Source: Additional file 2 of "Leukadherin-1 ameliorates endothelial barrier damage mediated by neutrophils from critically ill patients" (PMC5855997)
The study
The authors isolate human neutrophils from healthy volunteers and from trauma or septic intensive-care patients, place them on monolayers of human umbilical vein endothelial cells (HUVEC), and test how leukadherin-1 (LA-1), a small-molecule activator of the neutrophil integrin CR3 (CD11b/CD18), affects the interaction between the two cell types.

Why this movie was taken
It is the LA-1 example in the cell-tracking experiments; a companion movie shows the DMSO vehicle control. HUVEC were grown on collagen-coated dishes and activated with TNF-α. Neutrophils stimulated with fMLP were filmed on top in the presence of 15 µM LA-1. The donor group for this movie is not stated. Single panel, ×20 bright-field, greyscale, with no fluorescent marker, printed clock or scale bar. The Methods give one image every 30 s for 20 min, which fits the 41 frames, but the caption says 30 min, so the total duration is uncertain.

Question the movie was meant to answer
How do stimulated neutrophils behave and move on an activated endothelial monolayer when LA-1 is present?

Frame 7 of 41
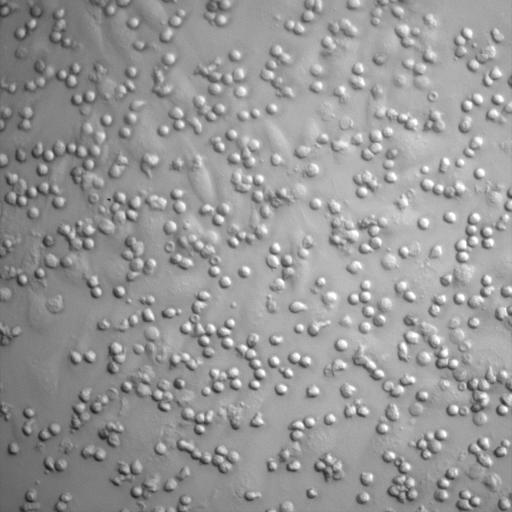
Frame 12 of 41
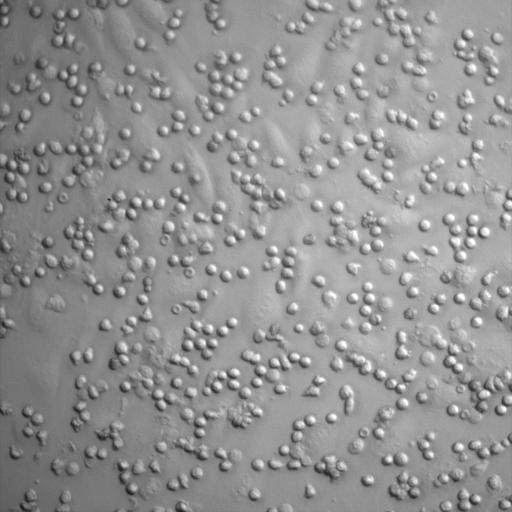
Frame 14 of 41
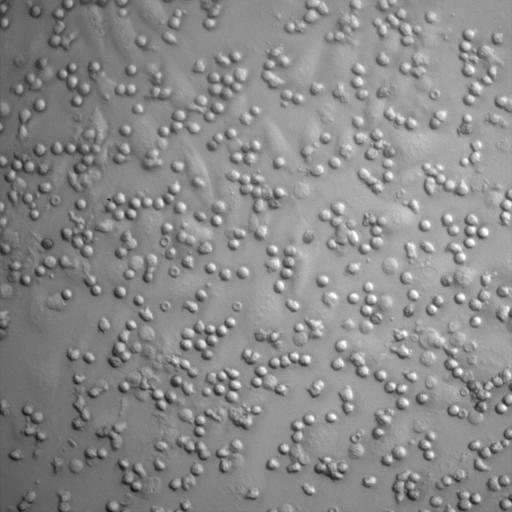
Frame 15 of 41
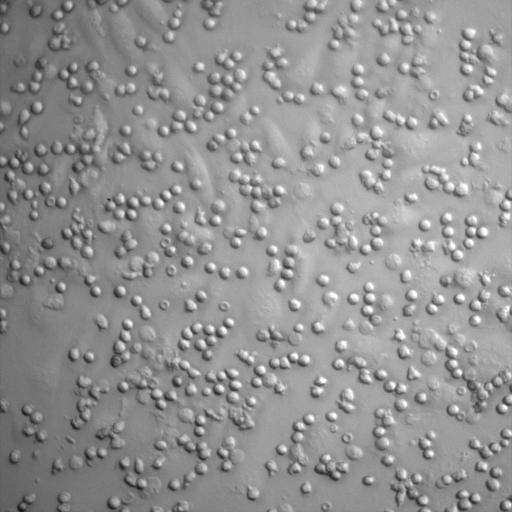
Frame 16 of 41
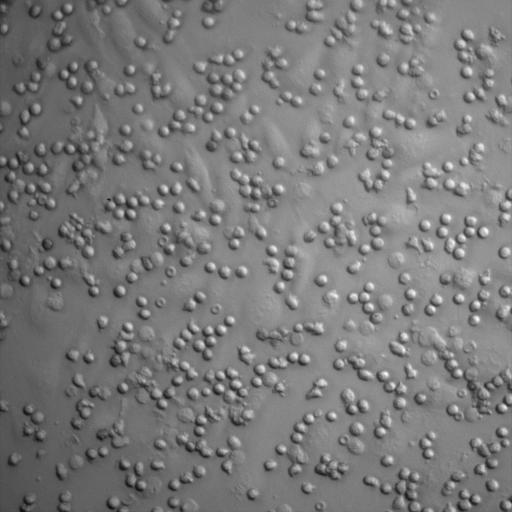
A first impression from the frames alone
Settled neutrophils hold position while tall and round, not visibly spread. Seen: after the early burst, the population becomes mostly round and stationary, and few of these cells flatten. Known: firm integrin adhesion in stimulated neutrophils commonly brings spreading and polarisation. Inference: LA-1 may favour small, strong contacts without outside-in spreading signals, or may suppress polarity independently of grip. Receptor desensitisation alone is less satisfying because the notes report that DMSO cells remain irregular and moving, but single fields differ in cell number and donors are unstated. Compound toxicity is also possible.

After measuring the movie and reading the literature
Drug-treated neutrophils stop crawling but drift slightly
In one movie with the integrin-activating drug LA-1, neutrophils on an endothelial layer largely stop crawling and more of them are round than in the one control movie, but most of the round cells that could be followed shift slowly rather than staying pinned, and how firmly they are attached was not tested.

What is missing comes first: this movie has no wash-off test, contact-area imaging, CD11b block or viability dye, so neither firm adhesion nor its cause can be shown. There is one movie per arm.

Neutrophils stimulated with fMLP normally polarise and crawl on inflamed endothelium. The first reader saw LA-1 cells become round and stationary, and proposed strong small contacts without spreading signals.

The loss of crawling is real. The fraction of cells re-found within 1.5 px in the next frame climbs from 0.33 to about 0.62 with LA-1, mostly within ten frames; in DMSO it stays at about 0.11-0.22. Drift, focus and repeated frames do not explain it. The source paper already plots this in all donor groups.

Roundness is partly confirmed. In label-hidden crops, 14 of 34 late LA-1 cells were smooth and round against 2 of 35 late DMSO cells. Two results count against the reader's wording: under half were clearly round, and early LA-1 cells scored the same 14 of 34, so no rounding over time was shown. An automated index separates the movies only weakly, though it dips at frames 2-5 and recovers by frame 10. Pale flat discs are present and uncounted. The paper does not mention neutrophil shape, and its Fig 2 shows round cells in untreated wells too.

'Hold position' needs correcting. In the 179-208 round LA-1 cells trackable over 12 frames, roughly half of those detected, squared displacement grows nearly linearly with time (exponent 0.88-1.01) without step-to-step memory. Of 153 followed for 20 frames, only about 11% ended within 2 px; the median shift was half a cell diameter. The 41 without neighbours behave alike, and frozen images give zero. Rigidly pinned cells on a still surface should plateau.

This does not prove weak attachment. Steps have heavy tails, a subset hardly moves, close neighbours move together, and endothelial features used as a reference also drifted, so active wriggling or a moving substrate could contribute. The red-cell-like reference is too small and one window plateaued. Many LA-1 cells survive aspiration in Fig 2, and LA-1 raises CD11b-dependent adhesion to ICAM-1 elsewhere.

The paper's 'increased tethering' is inferred from slowness. The nearest paper is the source itself; what remains new is a shape count in one movie and a caution that slow does not mean pinned. I rate this modest. A detachment assay with contact-area imaging, CD11b blockade and a viability dye would decide.

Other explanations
1. Firm, small-footprint CR3 contacts without outside-in spreading (the first reader's idea), about 25%. For: LA-1 promotes CD11b-dependent adhesion to ICAM-1 elsewhere; cells survive aspiration in Fig 2; neighbours share motion, as on a moving layer. Against: only 11% of 153 round cells ended within 2 px over 20 frames. Decisive detachment and contact-area tests cannot be run on this movie.
2. Suppressed polarity independent of CR3, or toxicity at 15 uM, about 15%. For: round, passively moving cells are what inert cells would look like. Against: an early shape-change burst is seen; the source cites earlier work that LA-1 is non-toxic; no viability loss in NK cells and monocytes. No block or dye here.
3. Field, donor or density difference, about 10%. For: about 500 vs 300 detections, one movie per arm, donor unstated, and untreated cells also look round in Fig 2. Against: Fig 4 shows the motility drop in all three donor groups.
4. Receptor desensitisation to fMLP alone, under 5%: DMSO cells stay irregular and moving.
5. Imaging artefact, under 5%.
Active wriggling or endothelial motion as the source of the wander is compatible with 1 or with the best explanation and is not separated.

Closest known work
Nearest: PMC5855997 (source; opened). Same: the drop in motility with LA-1. Left as new: only the shape count in one movie and the observation that the slowed round cells still drift with near-linear MSD.
PMC4291902 (opened, passages): LA-1 said to increase leukocyte adhesion and reduce tissue recruitment in a mouse kidney graft; no single-cell shape or motion in the passages read.
PMC6300665 (opened, passages): LA-1 raises myeloid adhesion to ICAM-1, blocked by anti-CD11b; no neutrophil spreading or tracking in the passages read.
PMC4991522 (opened, passages): LA-1 on human NK cells and monocytes, no viability loss at 24 h; no motility.
PMC11922956 (opened, passages): LA-1 and macrophage mechanosensing; shape measured for substrate stiffness, not for LA-1 neutrophils.
Lead from memory, not opened and not found by the searches: earlier work from the leukadherin developers on LA-1 adhesion through membrane tethers without integrin clustering. If right, unspread but attached cells are expected and novelty falls further.

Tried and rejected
Whole-population counting with a square template did not separate the conditions because neighbours contaminate it. With a disc template the fraction scored round was also only slightly higher in LA-1 (about 0.82 vs 0.75-0.82 late), so that measure barely supports the shape difference. Segmentation merged touching cells and picked up HUVEC relief, so its aspect ratios are not used, although they pointed the same way. Incremental tracking gave alpha about 1.0 but drifts about 2 px off the cell; absolute localisation agreed. The static-feature reference drifted and is contaminated by passing cells, which leaves endothelial motion open. A first absolute-tracking script failed. Ring objects as passive reference: too few and impure, and one window plateaued. Label-hidden scoring was by one scorer, and backgrounds differ, so blinding was imperfect. Tracks are survivors (LA-1 29-53% over 12 frames, 153/376 over 20; DMSO 4-9%), with jumps over 7 px cut, so motion is underestimated in both, more in DMSO. Adjacent pairs stayed together in 43% of 23 cases; moving chains are examples, not the rule.

